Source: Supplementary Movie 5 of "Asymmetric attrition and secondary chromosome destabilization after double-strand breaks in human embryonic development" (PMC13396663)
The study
The authors inject Cas9 protein with a guide RNA into thawed, donated human zygotes at the two-pronuclear stage to cut a chosen chromosome site, then follow the chromosomes by live imaging and by karyotyping single cells.

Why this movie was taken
It is one of several light-sheet recordings following DNA through the first cell divisions. Imaged embryos were injected with a guide targeting Xp or 16q23.1 (the latter with extra sites on chromosomes 10 and 18); which was used here is not stated. The single greyscale channel is a live DNA dye (SPY650-DNA or SPY555-DNA). Each frame is a maximum projection of a 200 µm stack with 2 µm steps. The printed clock runs from 0 to 48 h, about 15 min per frame. No scale bar. Cumulus cells around the embryos were very bright, and some were digitally subtracted.

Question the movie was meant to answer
How do the chromosomes and nuclei behave through successive divisions of this embryo?

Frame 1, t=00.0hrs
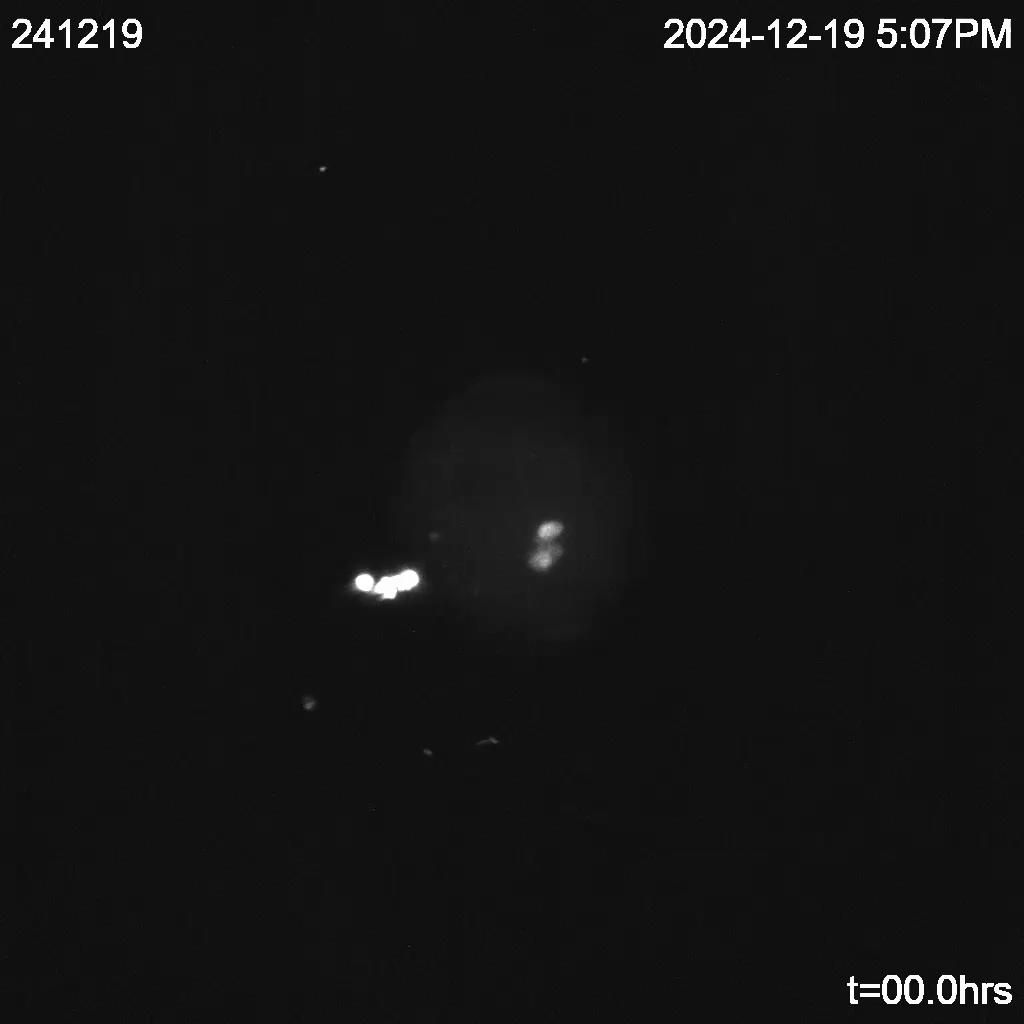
The subject is a human one-cell embryo, thawed at the two-pronuclear stage and injected with Cas9 and a guide RNA. At this stage the egg and sperm genomes normally lie in separate pronuclei, replicate their DNA, and condense as the envelopes break down. The chromosomes then gather on a common first mitotic spindle, and cleavage divides the large cytoplasm without growth. Maternal stores run these early cycles, and in other studies of human embryos checkpoint control and break repair are weak. A Cas9 break left unrepaired can therefore enter mitosis, where a chromosome arm lacking a centromere may lag, be mis-segregated, or form a micronucleus. The DNA dye can show such errors but cannot identify the cut chromosome.

The embryo now appears to be still one cell: weak dye background fills one broad, rounded cytoplasm with no visible cleavage. Two adjacent DNA masses lie off-centre within its outline, most likely the paired pronuclei before mitosis. They are compact and uneven, perhaps because chromatin is condensing or gathered within each pronucleus; in a projection, polar-body DNA above or below the cell is an alternative. The intensely stained cluster at the embryo's edge is probably attached cumulus nuclei. No division or chromosome error can be judged yet.

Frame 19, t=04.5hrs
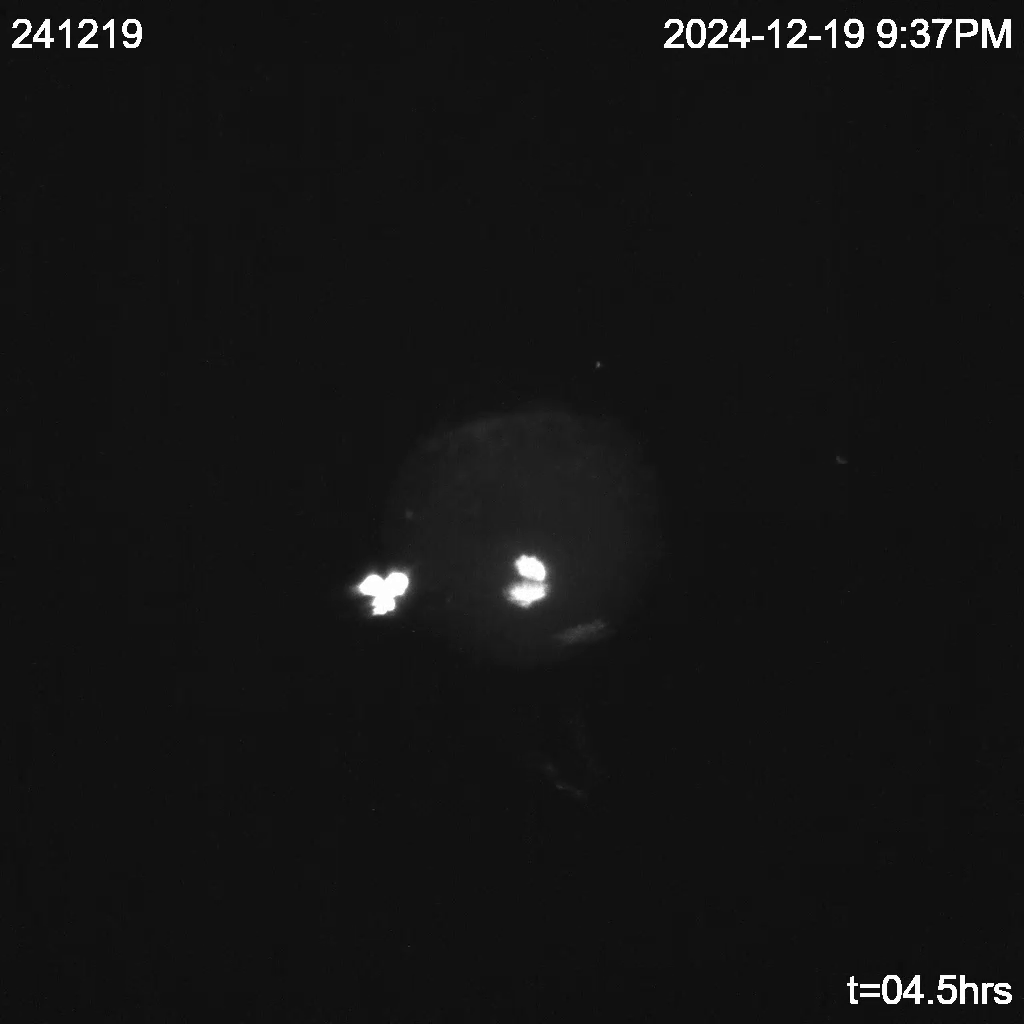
The zygote has not cleaved after 4.5 h: one undivided cytoplasm still encloses the paired DNA masses, which remain most consistent with the two pronuclear genomes. They shift together within the outline, crowd until they overlap at about 2.2 h, then show a narrow gap again by 4.5 h. This slow change over hours does not fit anaphase, which normally parts chromosome sets within minutes. More likely the pronuclei, or the whole zygote, reoriented, so the overlap need not mean that the genomes merged.

Both masses stain steadily more strongly over the first 3 h, then level off. The dye is probably still entering, since the cytoplasm and a faint elongated patch near the cortex also become easier to see; chromatin condensation may add to this, but brightness alone cannot prove it. The patch could be polar-body DNA or attached debris. No spindle alignment or lagging chromosome is resolved.

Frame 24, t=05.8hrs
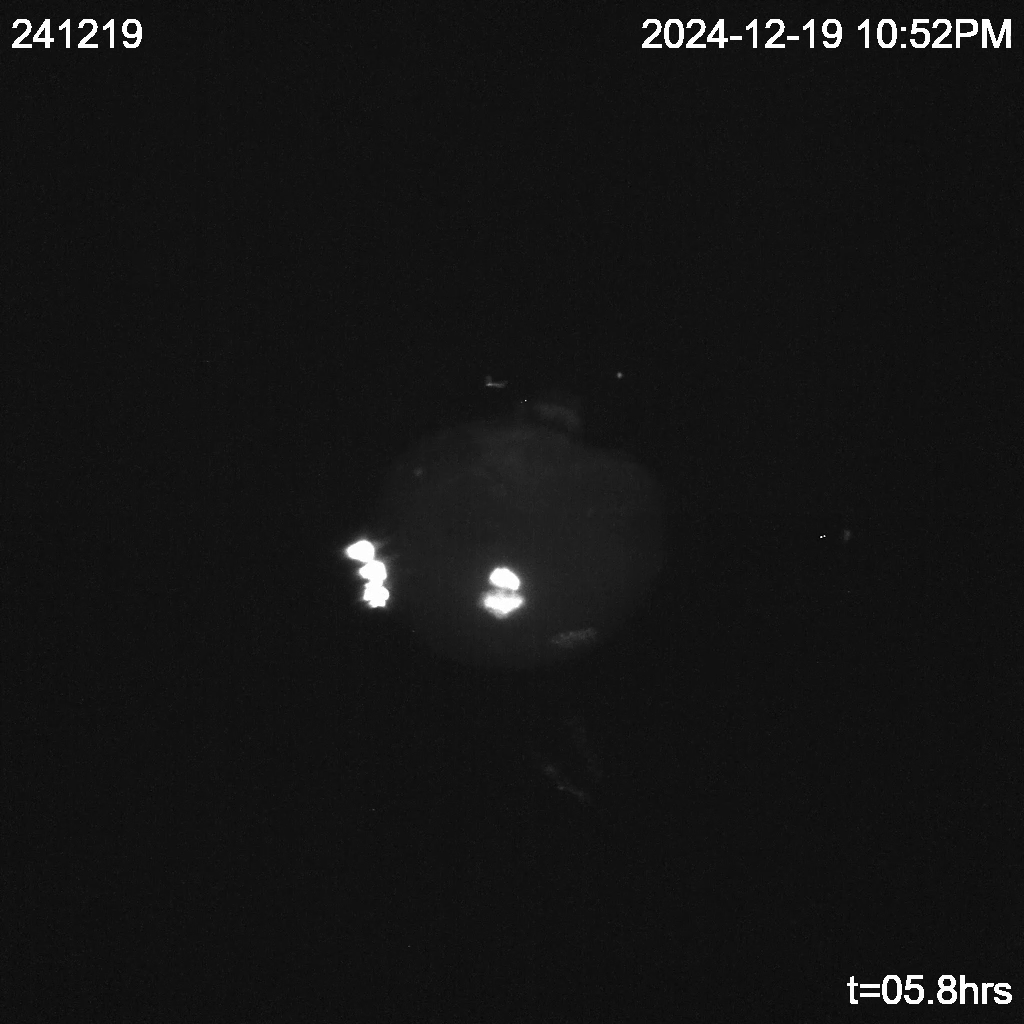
The embryo is still one undivided cell, but its surface changes shape: from about 5.0 h the upper cortex flattens and a faint body appears just outside it, with a shallow dip beside it by 5.8 h. This could be a polar body coming into view or a cytoplasmic bleb, perhaps from cortical contraction. It has no distinct DNA signal, and no cleavage furrow crosses the cell. The cortical spot, nearby cumulus nuclei, DNA pair and elongated patch shift in directions consistent with a slight rotation of the whole embryo, while the cumulus nuclei also spread from a cluster into a chain.

The paired masses stay compact, face each other closely and show no anaphase movement, so they still read best as the two parental genomes. Each is only about one-eighth of the cell's width, smaller than a whole human pronucleus, but this need not count against them: in human zygotes chromosomes are known to cluster where the pronuclei meet (work cited in PMC11199590), so the dye may mark gathered chromatin inside larger, unstained pronuclei. The bar-like patch at the cortex keeps its form and is more likely polar-body DNA or debris.

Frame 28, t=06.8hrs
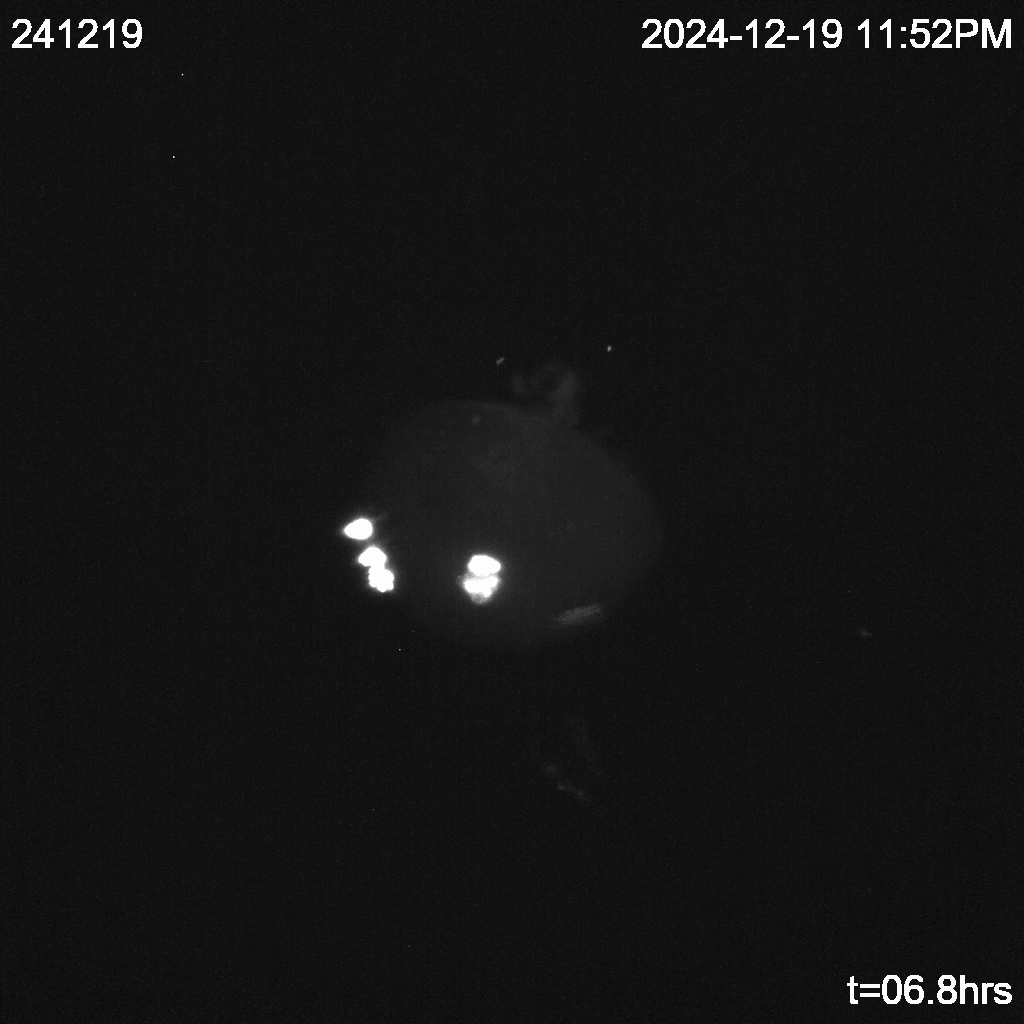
The zygote remains a single cell, and its surface dip proves temporary: the cortex smooths and rounds again by about 6.0 h, which argues against the dip being an early cleavage furrow. The body outside it extends into a faint, lobed ring, probably a polar body deforming, a bleb or cell debris; it still shows no distinct DNA mass.

The two parental genomes draw closer, their gap narrowing until they nearly touch at 6.8 h, and move together through the cell, away from the bar-like patch. Microtubules probably carry them, as pronuclei are normally brought together before the envelopes break down; no chromosome arms are resolved yet. The cortical spot travels along the upper cell edge while the cumulus nuclei mostly follow the slight drift of the cell. This corrects the earlier whole-embryo rotation idea: these parts do not move as one rigid body.

The patch keeps its place near the cortex and only becomes a little narrower and better defined, which a simple tilt could explain. Nothing is drawn to it and it does not split, so it does not behave like a spindle plate.

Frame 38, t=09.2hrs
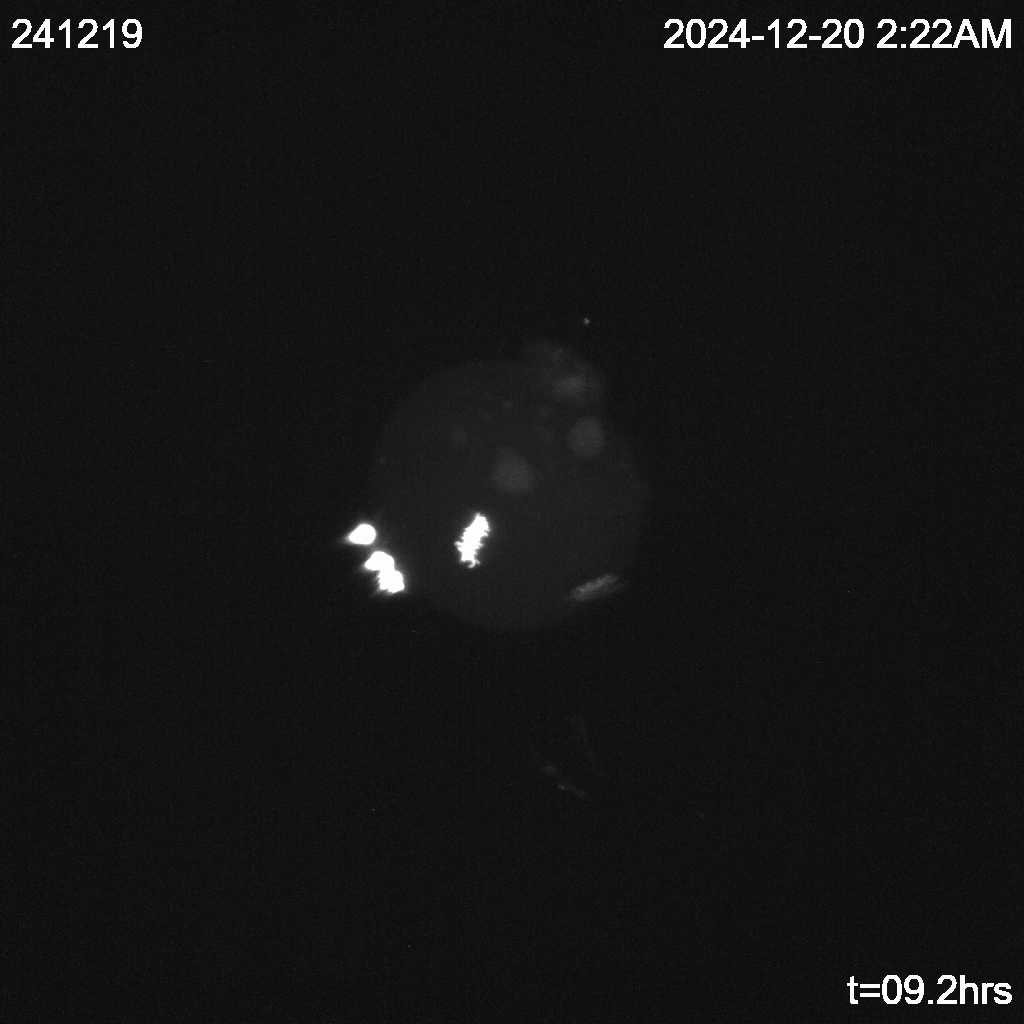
The zygote has entered its first mitosis, and its chromosomes are aligning into a metaphase-like plate. The paired DNA masses meet and merge by about 8.0 h, break up into distinct chromosome arms by 8.5 h, and tighten into a narrow plate by 9.2 h. This confirms that the pair were the two parental genomes. Envelope breakdown presumably let spindle microtubules capture both sets, with motors and kinetochore attachments drawing them to the equator. Arms still project from the plate, but no detached fragment is clear, and anaphase has not begun.

The cell becomes rounder as the genomes merge, consistent with mitotic cortical stiffening. The bar-like patch stays unchanged and takes no part in mitosis; polar-body DNA or debris remains possible. Faint bodies emerge within the cell outline and round up, perhaps surface fragments or cytoplasmic inclusions; their weak staining argues against condensed chromosomes.

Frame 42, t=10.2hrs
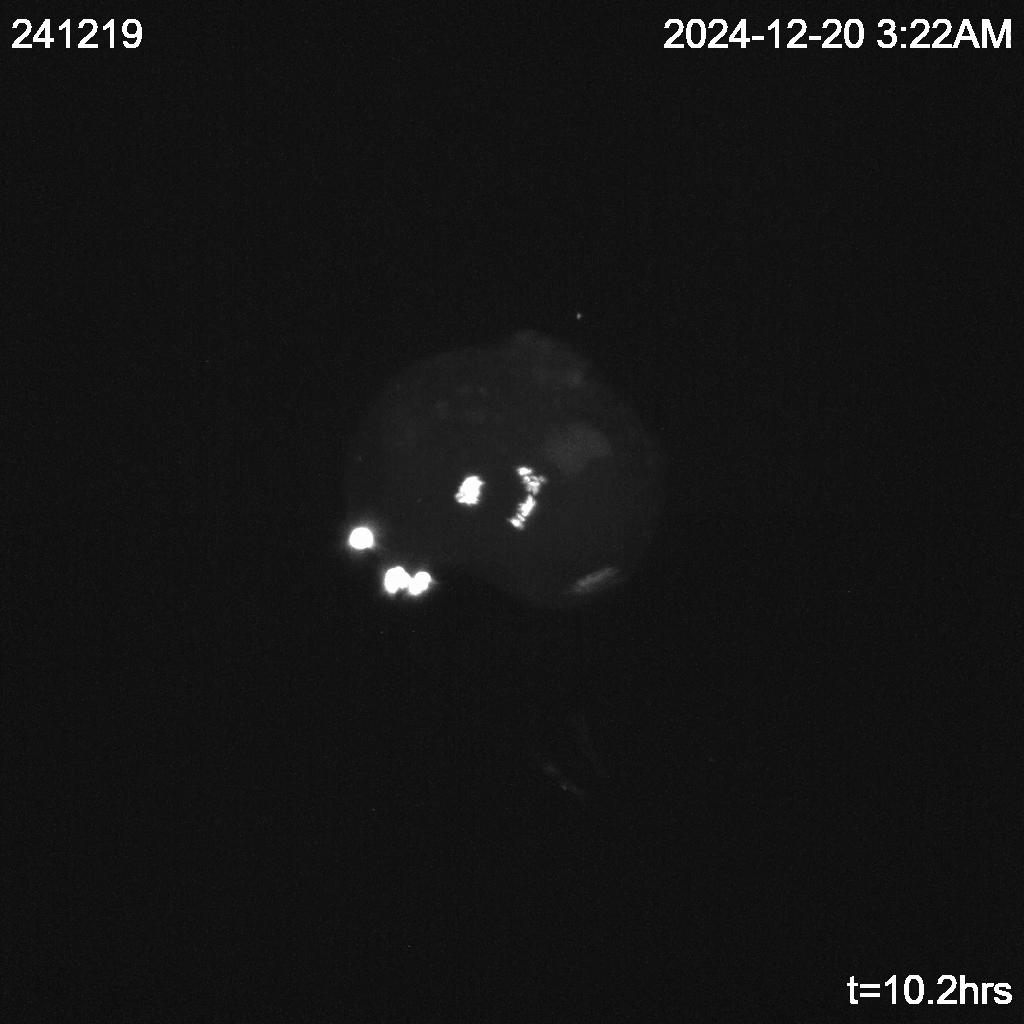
The zygote passes from metaphase into anaphase and begins to cleave. Its plate tightens and holds until about 9.8 h, probably while the last kinetochores attach. By 10.0 h it has split into two parallel chromosome sets, and by 10.2 h they are farther apart. This abrupt switch fits APC/C-driven loss of cohesin, after which shortening kinetochore fibres and spindle elongation part the sister chromatids. Some arms trail into the gap at 10.0 h; no persistent bridge or isolated laggard is clear at 10.2 h, but small fragments could be missed.

One set is compact, while its sister is elongated and uneven with a narrow waist. Tilt or unequal compaction could explain this, so it does not establish missegregation.

The cell lengthens along the division axis and indents beside the cumulus nuclei, roughly level with the gap between the sets, consistent with an actomyosin furrow starting on one side. The cumulus nuclei rearrange there, probably pulled by the moving cortex. The two faint bodies converge and now overlap or fuse near one set, favouring cytoplasmic inclusions over chromosomes.

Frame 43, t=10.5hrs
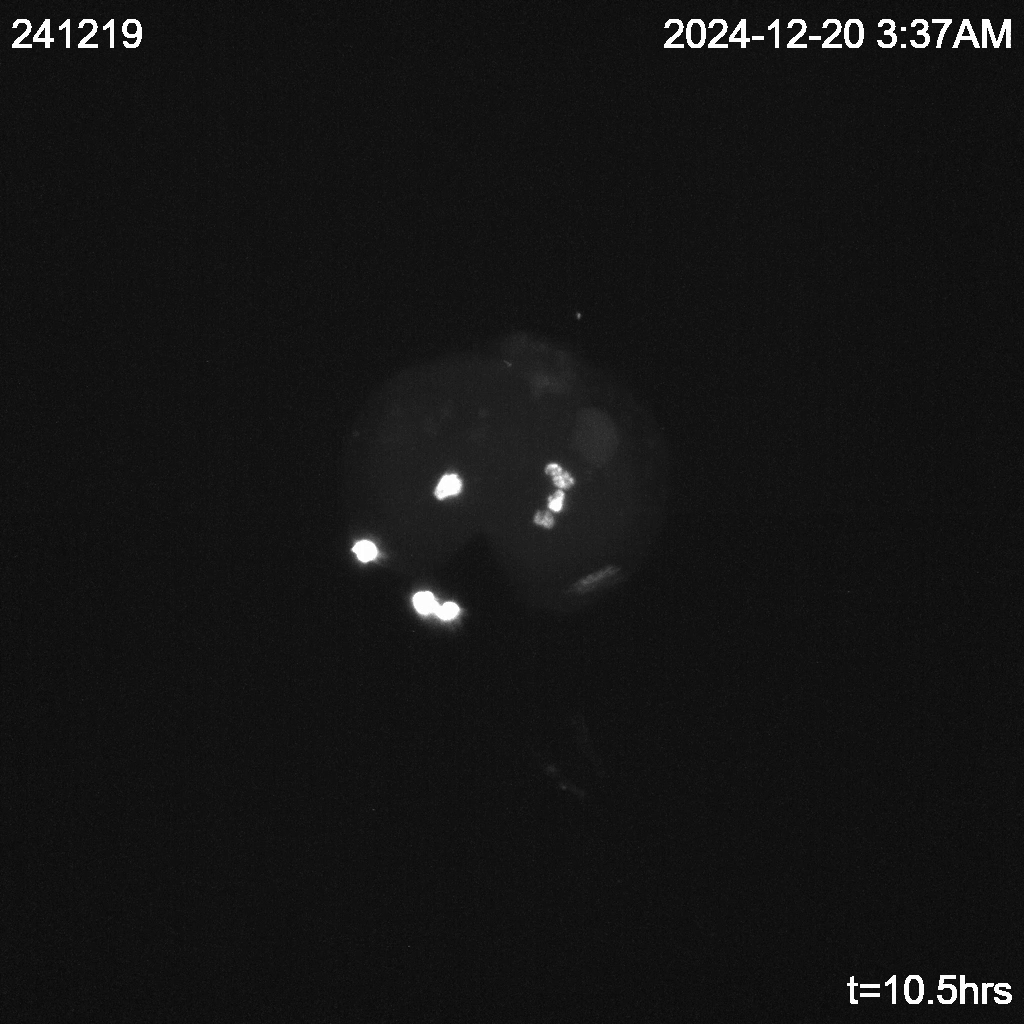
The zygote moves from anaphase into telophase while cytokinesis advances. The two chromosome sets nearly double their separation in 15 min, probably through spindle elongation, and the furrow deepens into a sharp notch aimed between them. It still cuts from one side only, with no matching indentation opposite, so the daughters are not yet separate. The paired cumulus nuclei shift toward its mouth, supporting attachment to the moving cortex.

The daughter sets now differ more clearly. One stays compact and bright, while the narrow-waisted set resolves into three smooth-edged lumps, the outer two dimmer. This makes tilt alone a weaker explanation: its chromosomes are probably decondensing in clusters, which separate envelopes could enclose as a lobed or multiple nucleus. Whether the lumps will fuse is unknown, and they do not prove a Cas9-induced error. No bridge or laggard is visible in the gap.

The converged faint bodies now form one round body, favouring fusion of inclusions.

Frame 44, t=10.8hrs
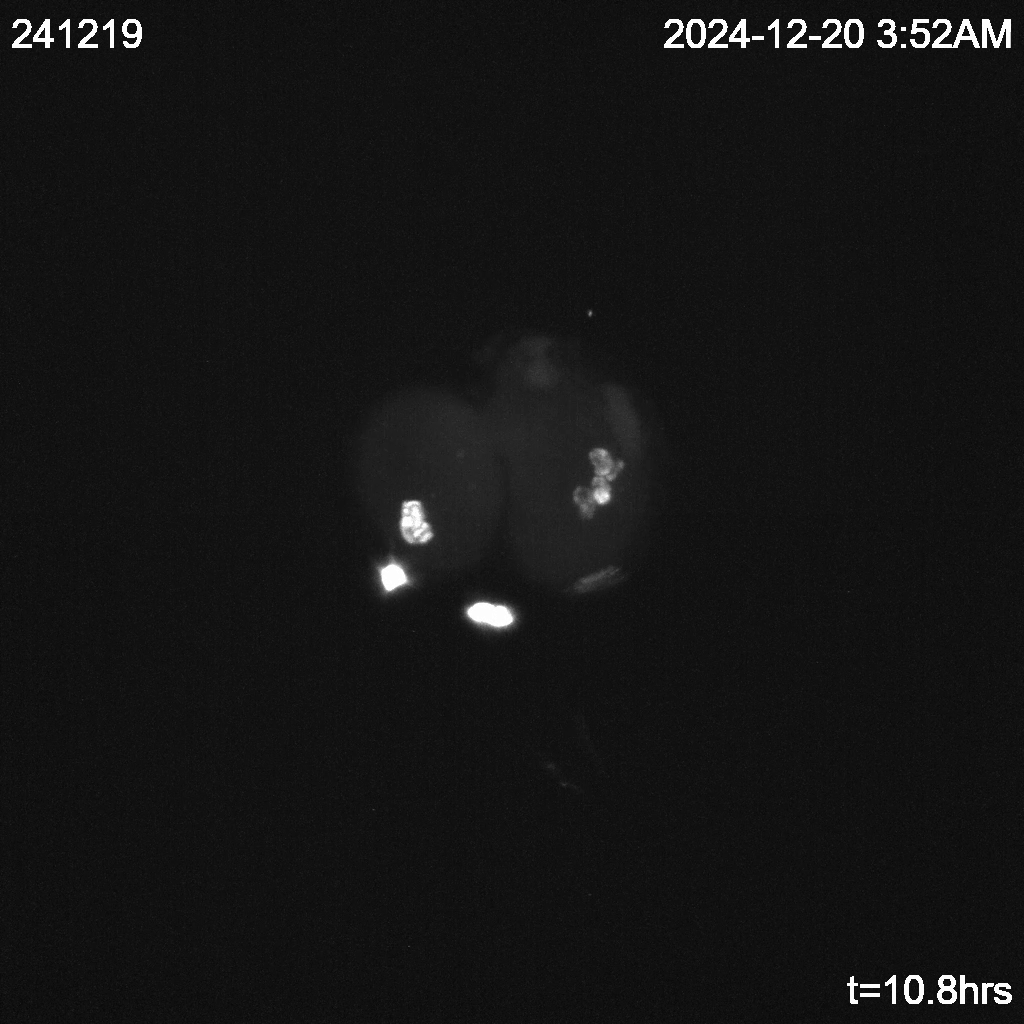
The embryo is now at the two-cell stage, or very nearly so. The one-sided furrow has extended across the cytoplasm, leaving a dark cleft between two rounded blastomeres, and the opposite margin is now indented too. The far end of the cleft is hazy and the dye cannot show abscission, so a narrow cytoplasmic link may persist. The DNA sets move much farther apart, toward the outer sides of their cells, probably through continued spindle elongation and cell reshaping.

Both sets are decondensing and probably rebuilding envelopes. The formerly compact set becomes larger and lumpy, so its earlier contrast with its sister was partly a difference in timing. The sister set swells into dimmer lobes, some with brighter rims, strengthening the idea of several envelope-bound chromosome clusters. A small side lobe could be a micronucleus or part of a lobed nucleus. No DNA bridge crosses the cleft.

The round body is now a thin strip along the cortex, which weakens the inclusion reading: it may be a surface fragment or polar body pressed flat.

